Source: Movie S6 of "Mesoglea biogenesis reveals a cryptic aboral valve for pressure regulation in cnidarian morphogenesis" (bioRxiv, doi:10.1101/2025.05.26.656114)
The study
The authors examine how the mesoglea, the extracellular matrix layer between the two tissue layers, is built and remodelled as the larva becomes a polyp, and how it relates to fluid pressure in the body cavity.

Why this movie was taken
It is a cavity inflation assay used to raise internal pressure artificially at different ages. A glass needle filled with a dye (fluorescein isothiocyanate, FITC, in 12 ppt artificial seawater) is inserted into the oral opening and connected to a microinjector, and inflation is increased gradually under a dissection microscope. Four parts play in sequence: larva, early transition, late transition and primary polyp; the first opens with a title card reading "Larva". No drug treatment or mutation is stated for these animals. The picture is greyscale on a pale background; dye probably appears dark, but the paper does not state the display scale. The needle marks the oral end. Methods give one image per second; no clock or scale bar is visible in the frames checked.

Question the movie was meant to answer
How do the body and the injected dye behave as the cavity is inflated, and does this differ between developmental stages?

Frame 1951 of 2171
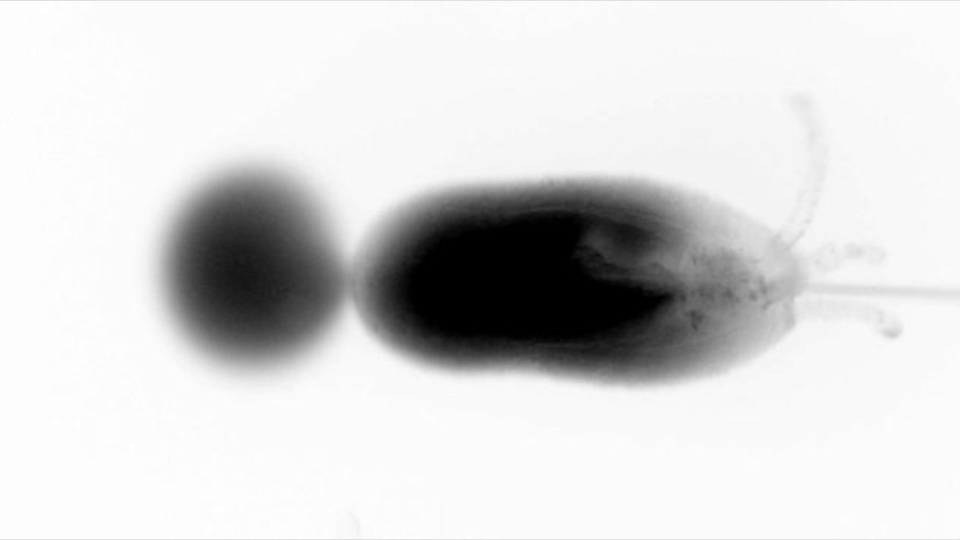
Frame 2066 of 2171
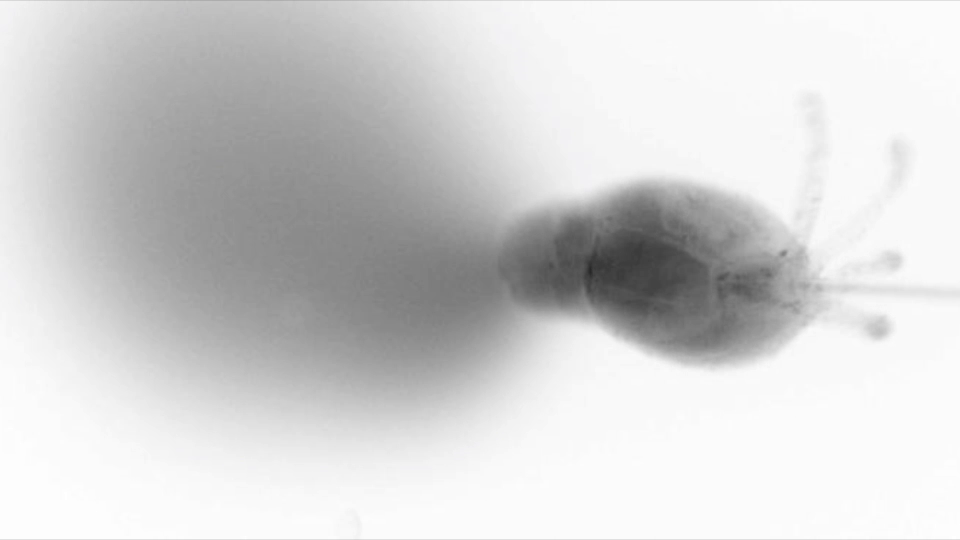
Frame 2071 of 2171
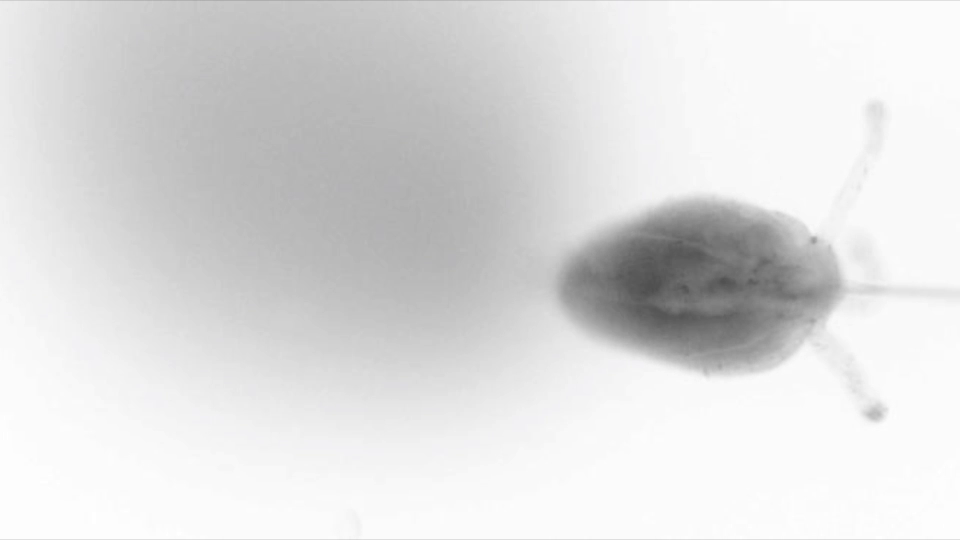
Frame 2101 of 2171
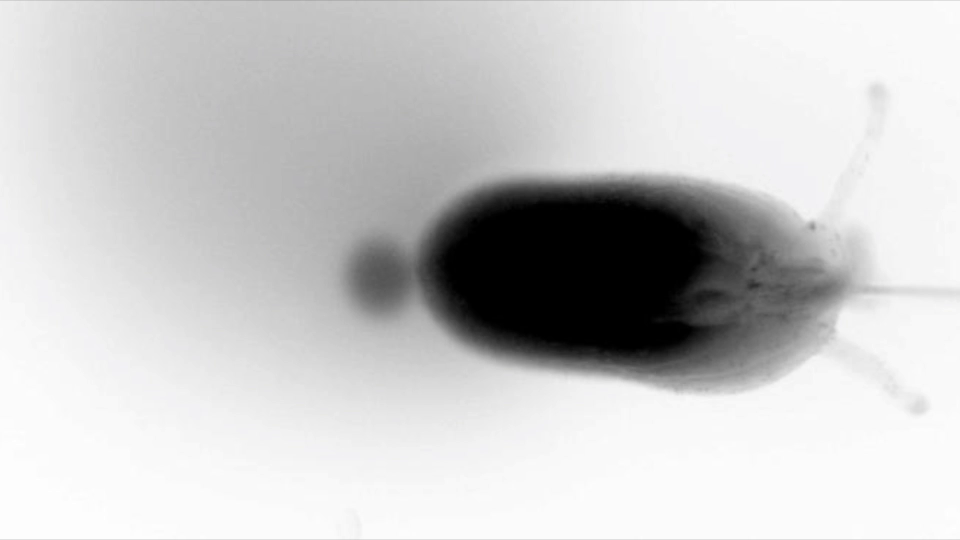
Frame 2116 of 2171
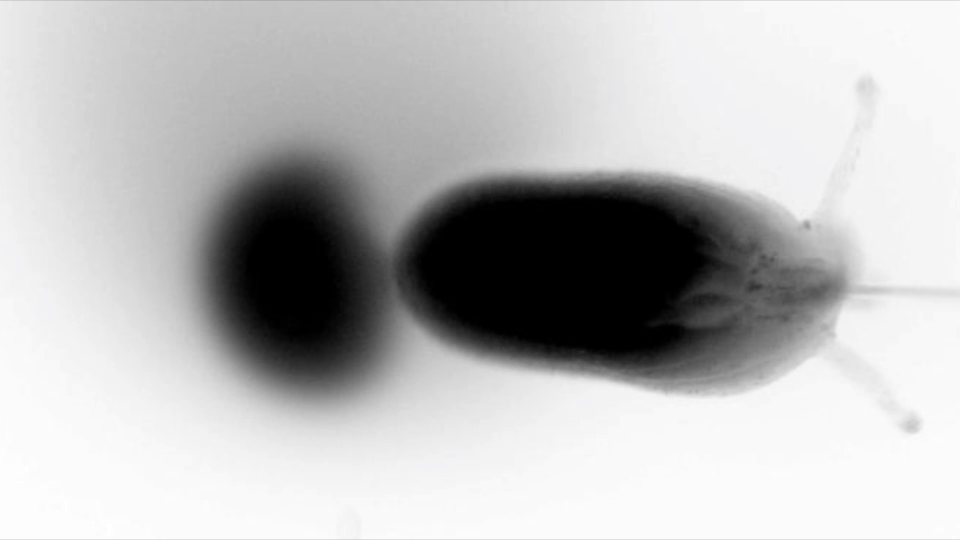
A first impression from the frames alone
The aboral outlet opens, nearly or fully stops, then reopens at the same spot. Seen: a narrow-necked dye cloud leaves the pole at 1951. By 2071 the neck is gone. The body then refills substantially before a small new puff appears on the same axis at about 2101. Inference: this is more like a resealable, probably muscular, pore than a spreading tear, because the wall holds a second large load before leaking. A small wound pinched shut by contraction remains possible, and footage appears to be missing just before the closure.

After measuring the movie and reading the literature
Polyp's rear outlet stops leaking, then reopens
In one young sea anemone pumped up with dye, fluid jets from the rear tip, the leak has stopped after a cut in the film, and a second jet starts from the same region once the body refills; the source paper already describes this site as a pressure valve that ruptures and repairs in cycles.

What could not be tested comes first. There is no pressure trace, the moment of closing is cut out, the muscle ring is invisible, and the evidence is one animal with two openings. The one check available, whether the second leak starts at a lower load, came out against a fully restored seal if body size stands in for load.

A primary polyp is filled with dye through its mouth. Between frames 1945 and 1949 a narrow-necked jet leaves the aboral pole. After filling stops the body shrinks for about a hundred frames with the cloud joined to the pole. By 2069 its volume index is half that at opening, and dye is still densest beside the exit, which suggests, without measuring, continuing outflow.

The film is cut between 2069 and 2073. The same cloud, faded by about half, remains, and the water beside the tip is now the clearest on the axis. Filling resumes. Dye packs against the pole while external dye stays flat to 2085, and probably 2089. A small rise close to the body from 2089 may be its blurred edge or an early seep. A puff appears at 2097, then a jet. Both exits lie within about 4 pixels of the body midline in this flat view. The observation holds, including the suspicion of missing footage.

The interpretation is only partly carried. In this animal the outlet was probably sealed or held shut early in the refill (0.8). The second opening came at 0.76-0.86 of the first volume index, so a fresh rupture pinched shut by contraction remains possible (0.35), as does low driving pressure (0.15). Muscle action is not shown here. In the one late-transition clip dye leaves from the shoulder, not the tip, so nothing is claimed beyond this polyp.

The source paper reaches the same idea from other evidence: no permanent pore, contractile rings in open and closed states, and 'cycles of epithelial disruption and repair'. Its model includes both valve and wound. Aboral leaks occurred in 7 of 9 siblings and 1 of 9 FGFRb mutants. It shows a single leakage event and I found no account of a second opening in one animal. Movie S3 adds weak support: one BPY-treated animal expels debris in steps, exit unresolved. Outside the paper, Hydra spheroids rupture repeatedly at actin foci and typically reseal within about ten minutes.

What is left as new is small: filmed stop and second opening in one animal, with a hint of hysteresis. Repeated cycles recorded without cuts, with pressure, would test it.

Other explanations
(1) Rupture from the first inflation, pinched shut by contraction and re-split. For: second opening at 0.76-0.86 of the first index. Against: nothing decisive; a retained refill and the same exit are predicted by this too. About 0.35; overlaps 'outlet held shut' above and the paper's own rupture-and-repair model.
(2) No closure, only too little driving pressure early in the refill. For: pressure not recorded; tissue slack at 2073; possible seep from 2089. Against: index rises 4.37 to 7.99 with no clear external dye. About 0.15.
(3) Different animal or take. For: pose and tentacles change. Against: the faded cloud and a background speck persist. About 0.03.
(4) Saturation or display artefact. Against: external dye is read in unsaturated background and the same reading detects the puff at 2097-2101. About 0.02.

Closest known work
Nearest: PMC13089338 (opened in passages), the published source paper. Same valve and the same rupture-and-repair model; adds adult inflation. Left as new: only a filmed stop and second opening in one animal, and a hint of a lower second threshold. PMC11925399 (opened in passages): regenerating Hydra rupture repeatedly at actin foci and typically reseal within about 10 min. Same: recurrent release and resealing at a muscle-organised site. Different: species, regenerating spheroid, future head site, osmotic swelling. PMC8664257: abstract only, not opened. Searches for aboral pores found nothing closer.

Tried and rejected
Gradient segmentation failed. Automatic tips merged body and plume, so tips were set by eye on gridded crops and widths measured from them. Automatic neck finding failed at 2097, 2101, 2117 and 2121; only 2105-2113 used. S3 DMSO debris index swamped by the arena edge. Late-transition clip: slow seep at the upper-left shoulder that grows overall (minimum grey 140 to 15, not monotonic) and is not seen to close; 1 clip. Dropped from the first version: the statement that no leak occurs up to index 9.5, because OD near the body rises from 2089.

